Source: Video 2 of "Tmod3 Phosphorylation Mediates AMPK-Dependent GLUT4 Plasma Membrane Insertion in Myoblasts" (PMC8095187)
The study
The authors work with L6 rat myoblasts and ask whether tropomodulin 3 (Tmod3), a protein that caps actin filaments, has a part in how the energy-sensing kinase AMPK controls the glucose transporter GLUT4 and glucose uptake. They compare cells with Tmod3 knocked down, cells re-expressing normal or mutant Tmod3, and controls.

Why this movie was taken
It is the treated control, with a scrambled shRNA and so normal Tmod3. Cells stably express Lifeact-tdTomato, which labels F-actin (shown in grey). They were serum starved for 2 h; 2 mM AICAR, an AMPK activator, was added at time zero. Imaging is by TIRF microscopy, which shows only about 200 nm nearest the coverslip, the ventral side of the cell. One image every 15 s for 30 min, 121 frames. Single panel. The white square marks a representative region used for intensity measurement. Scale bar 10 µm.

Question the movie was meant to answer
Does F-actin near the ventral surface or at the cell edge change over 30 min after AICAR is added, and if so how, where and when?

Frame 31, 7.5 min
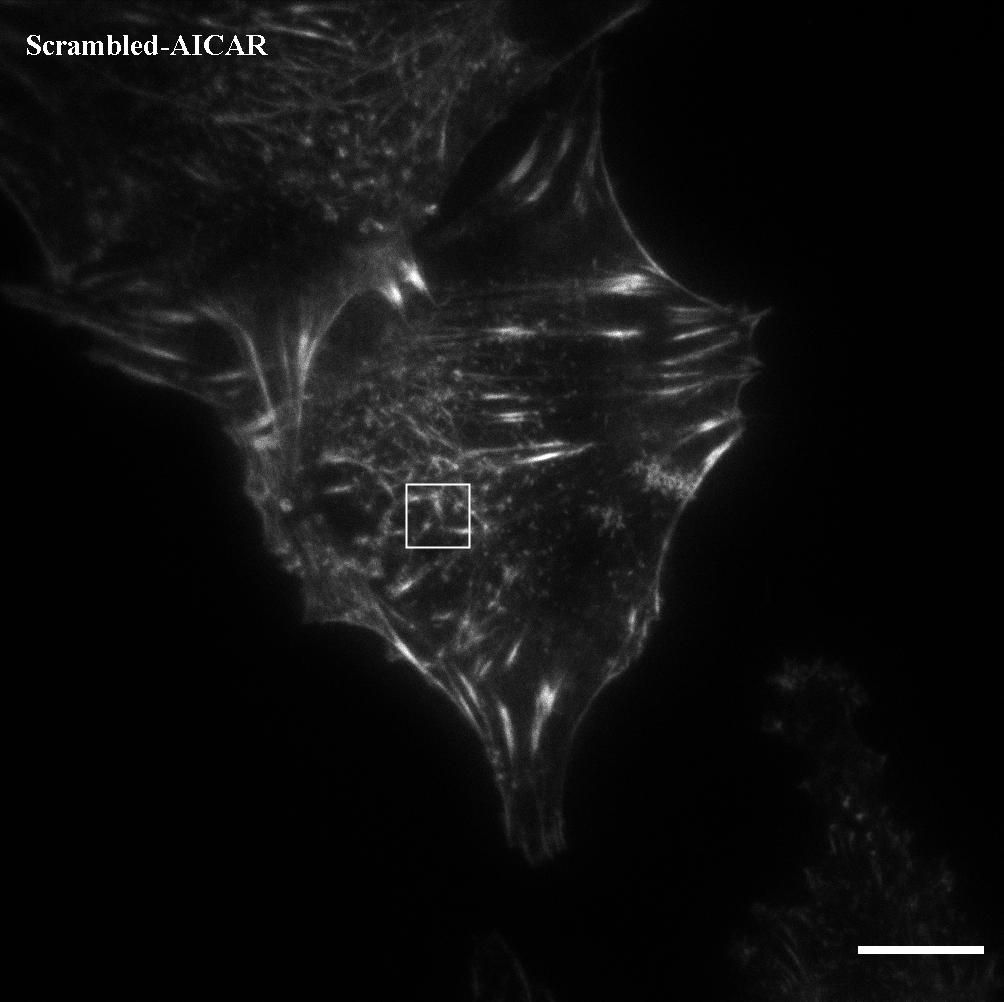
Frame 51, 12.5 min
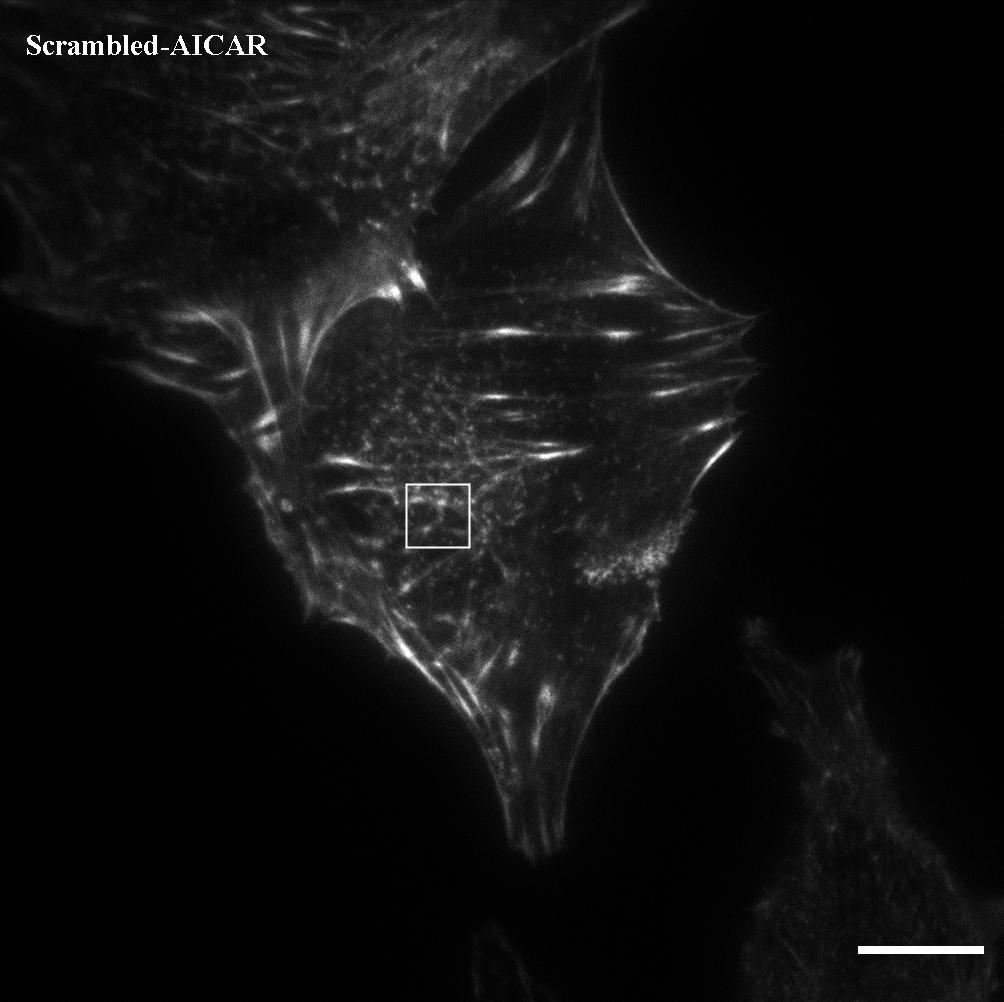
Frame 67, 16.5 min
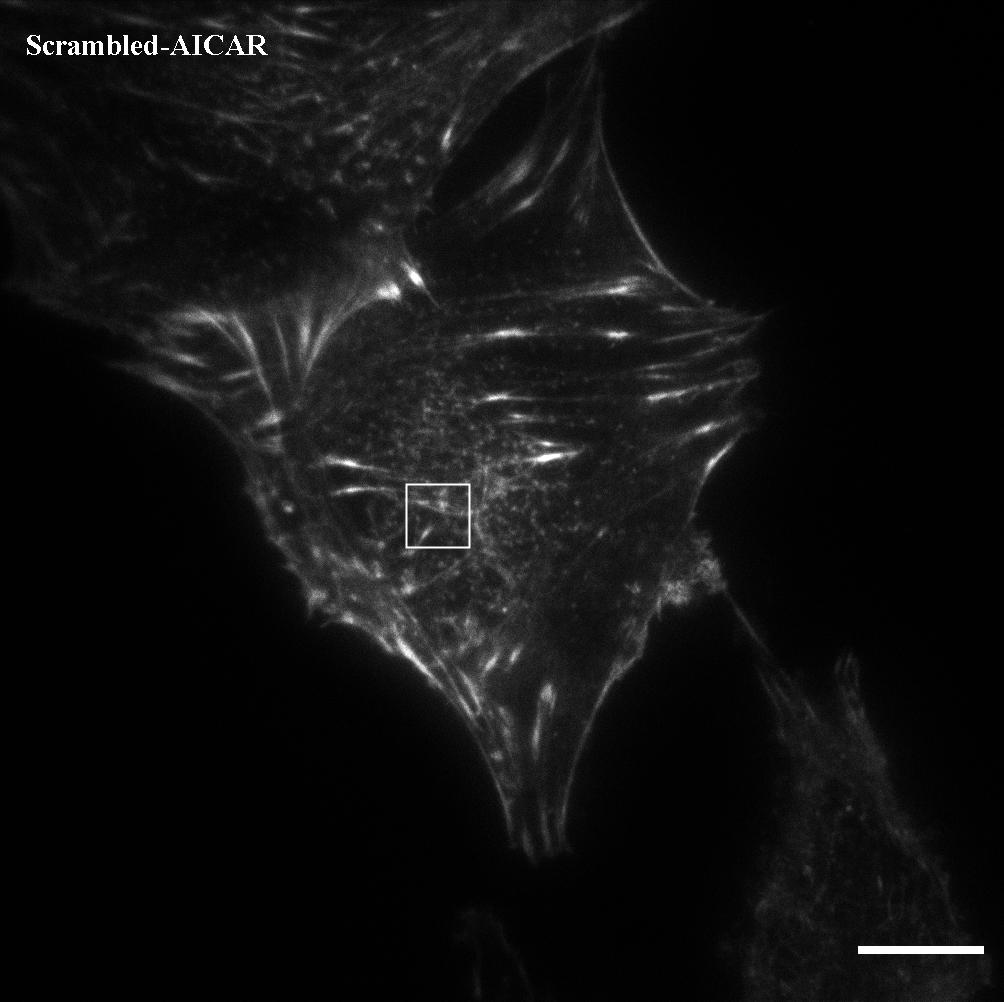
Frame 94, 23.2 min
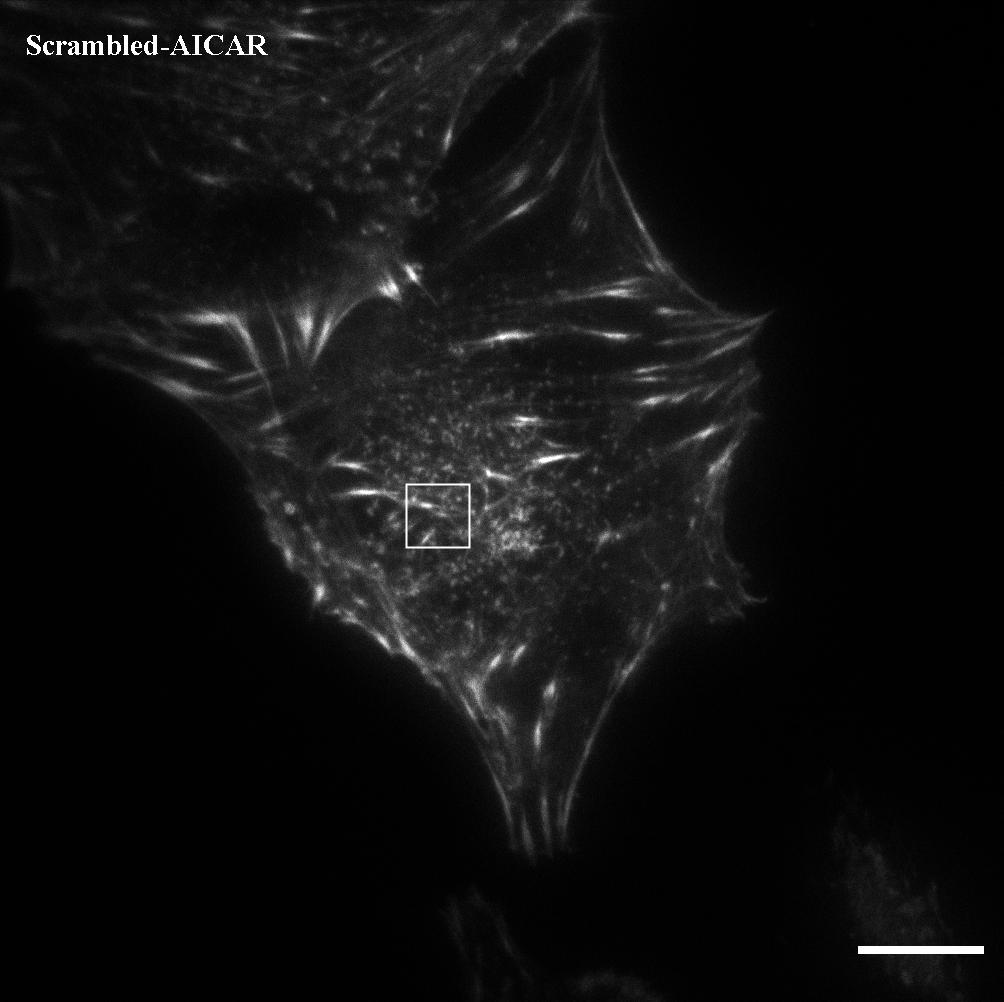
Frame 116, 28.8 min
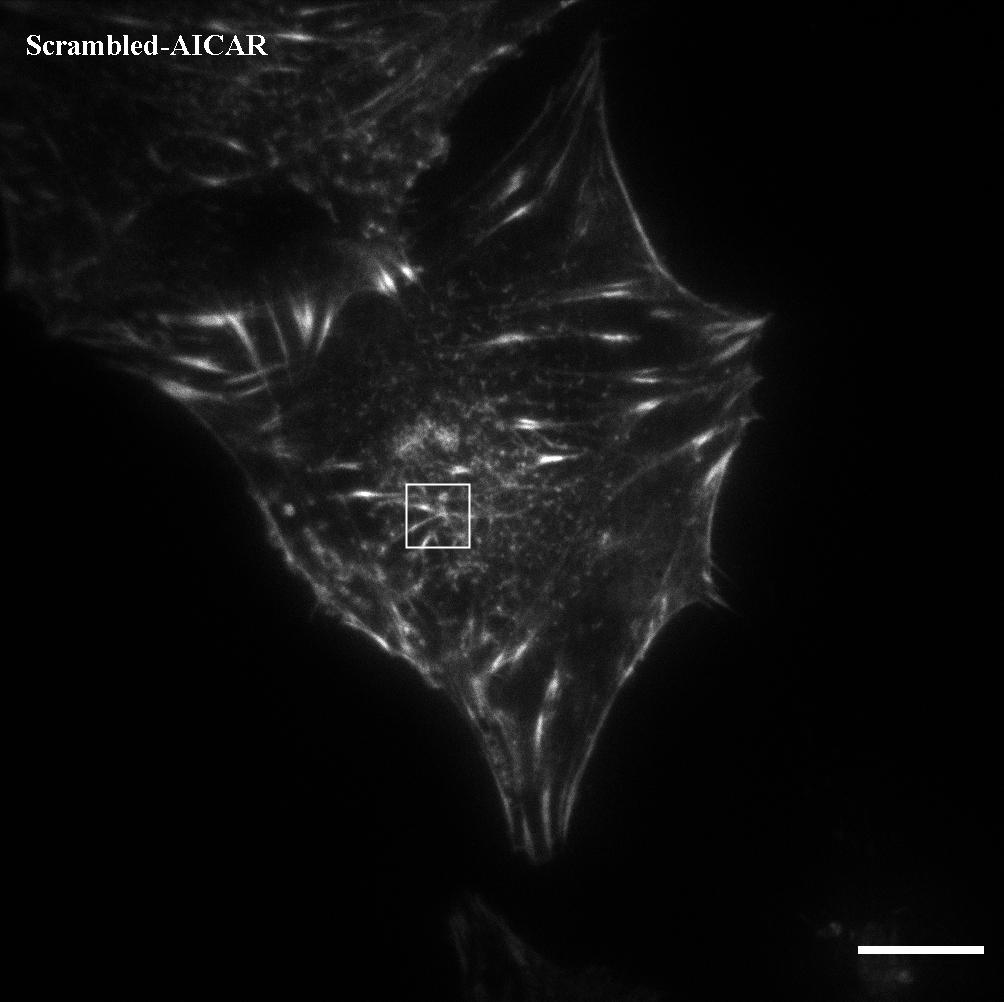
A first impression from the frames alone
Actin bursts hand over in sequence, as if the cell supports one major burst at a time. Seen: the first wave's actin thins in the lobe at about 21-22 min, just as the second burst ignites beside the square (about 21 min). The second disperses by about 27 min and the third ignites at about 27.5 min. As the third breaks up near 30 min, puncta grow on the far side of the square. Bursts also get shorter: about 15 min, 6 min and 2.5 min. Inference: bursts may compete for a limiting pool (G-actin, Arp2/3 activators, membrane or a global inhibitor), or each collapse may release the next. An exception is that two early foci coexisted for about 3 min before merging, so exclusion is not absolute. With one cell and three handovers, chance is possible.

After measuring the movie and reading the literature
Actin bursts mostly take turns, rule unproven
In this one muscle precursor cell four actin bursts on the underside peak one after another, but their beginnings and ends overlap, and in one of three other cells two bursts peak together, so a one-at-a-time rule is not shown.

First, the tests that limit this finding. A relay or competition rule needs less overlap than chance across cells, and a perturbation of the shared pool. The first came out non-significant when four cells were pooled (p 0.09-0.24); the second cannot be done here. In this movie alone one of three cut-offs gives p 0.005, which goes against my reading and is why weak competition stays open.

What is seen. The ventral cortex of this AICAR-treated myoblast makes discrete bursts of punctate actin: a right-side wave that becomes a lobe, a cluster beside the square, and a weaker patch above it. The first reader missed a fourth, early burst above and left of the square. At half of their own peak, the four bursts do not overlap in 0 of 3 successive pairs out of line: early at frames 4-12, wave 34-53, cluster 82-102, patch 109 to the end. That is sequential, but the gaps are 5.5, 7.25 and 1.75 min, so it is not a close handover. At low levels all 3 pairs overlap; near frame 81 lobe and cluster are equally strong, about 20 um apart. The claimed shortening fails because the last burst is cut off and the early one was short.

Other cells. Of five movies opened, three have two or more bursts. In WT-AICAR two patches about 11 um apart peak together, though they merge at threshold. In WT-Control a pair overlaps only in its tails. In a Tmod3-knockdown cell a ring burst and a nearby focus overlap at quarter peak but not half peak, and no burst follows for about 16 min. So non-overlap at half peak holds in 2 of 3 other cells, where chance gives it about half the time in each. Each condition is one cell; AICAR or Tmod3 effects cannot be judged.

The source paper plots only averaged intensity (Figure 5; Supplementary Figure 5). The nearest opened paper, PMC4289068, already reports recurring dorsal ruffles, succession after decay of the previous one, and a limited reactive species. Ventral actin waves in mammalian cells are known (PMC3206032).

Conclusion (inference): ordinary ventral actin bursts that mostly took turns in this cell. Strict exclusion is contradicted; soft competition is possible but unproven.

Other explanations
1. Soft competition for a shared pool or inhibitor: strong phases avoid each other, tails may coexist. About 25%. For: p 0.005 at the 25% cut-off in this cell, 0 of 3 half-peak overlaps here, 2 of 3 other cells without half-peak overlap. Against: pooled tests not significant; WT-AICAR peaks coincide.
2. Strict exclusion, or each collapse releases the next: about 4%. Against: tail overlap in 3 of 3 pairs, half-peak gaps of 1.75-7.25 min, a roughly 16 min silence after a collapse in shTmod3-AICAR (1 of 1 such gap looked at), coincident peaks in WT-AICAR.
3. Focus or height artefact: about 6%. Against: local textured patches move and protrude while stress fibres nearby persist; Perfect Focus used. TIRF can still hide a burst that lifts off the glass, as the lobe might, which would change its apparent end.
AICAR as cause cannot be tested on single cells: one WT-Control cell and one Tmod3-knockdown cell also show bursts.

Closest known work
Nearest, opened: PMC4289068. Dorsal ruffles in NIH 3T3 fibroblasts recur; no concentric wave trains were seen, 'a succeeding CDR would only form if the preceding CDR either closed or decayed'; recovery time grows with size; simultaneous ruffles fuse; the authors attribute dynamics on random-shaped cells to a limited reactive species. Same: recurrence, fusion, limited-resource idea. Differs: dorsal, other cell type. What is left as new: only the description of such bursts on the ventral side of L6 myoblasts.
Opened, passages only: PMC3206032, ventral F-actin waves in several mammalian lines; PMC5481797, mass-conserving bistable model; PMC5154761, Dictyostelium cups and basal waves, 62% of cups arise by splitting; PMC9678867, melanoma actin patches, not about succession.
Abstract only: PMC6586355, actin networks compete for limited proteins. Searches for AICAR or myoblast actin waves returned unrelated papers, so absence is weakly tested.

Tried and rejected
My first reading, that overlap simply refutes the sequence, was too strong: it rested on low thresholds, and half-peak phases are sequential here. I also first took WT-Control as clear coexistence; that pair overlaps for only 3 frames at 10% and none at 25%. A non-wrapping placement test at half peak gives chance probability 0.095 for this movie and 0.30 for at least 3 of 4 cells without overlap; at 25% it gives 0.0004 for zero overlap, but the observed overlap was 6 frames, so that figure does not apply. Absolute thresholds are not matched for expression between movies; own-peak fractions avoid this. Intensity maps not used because fibres dominate. Needed and not possible: long recordings, many cells per condition, monomer-pool perturbation.

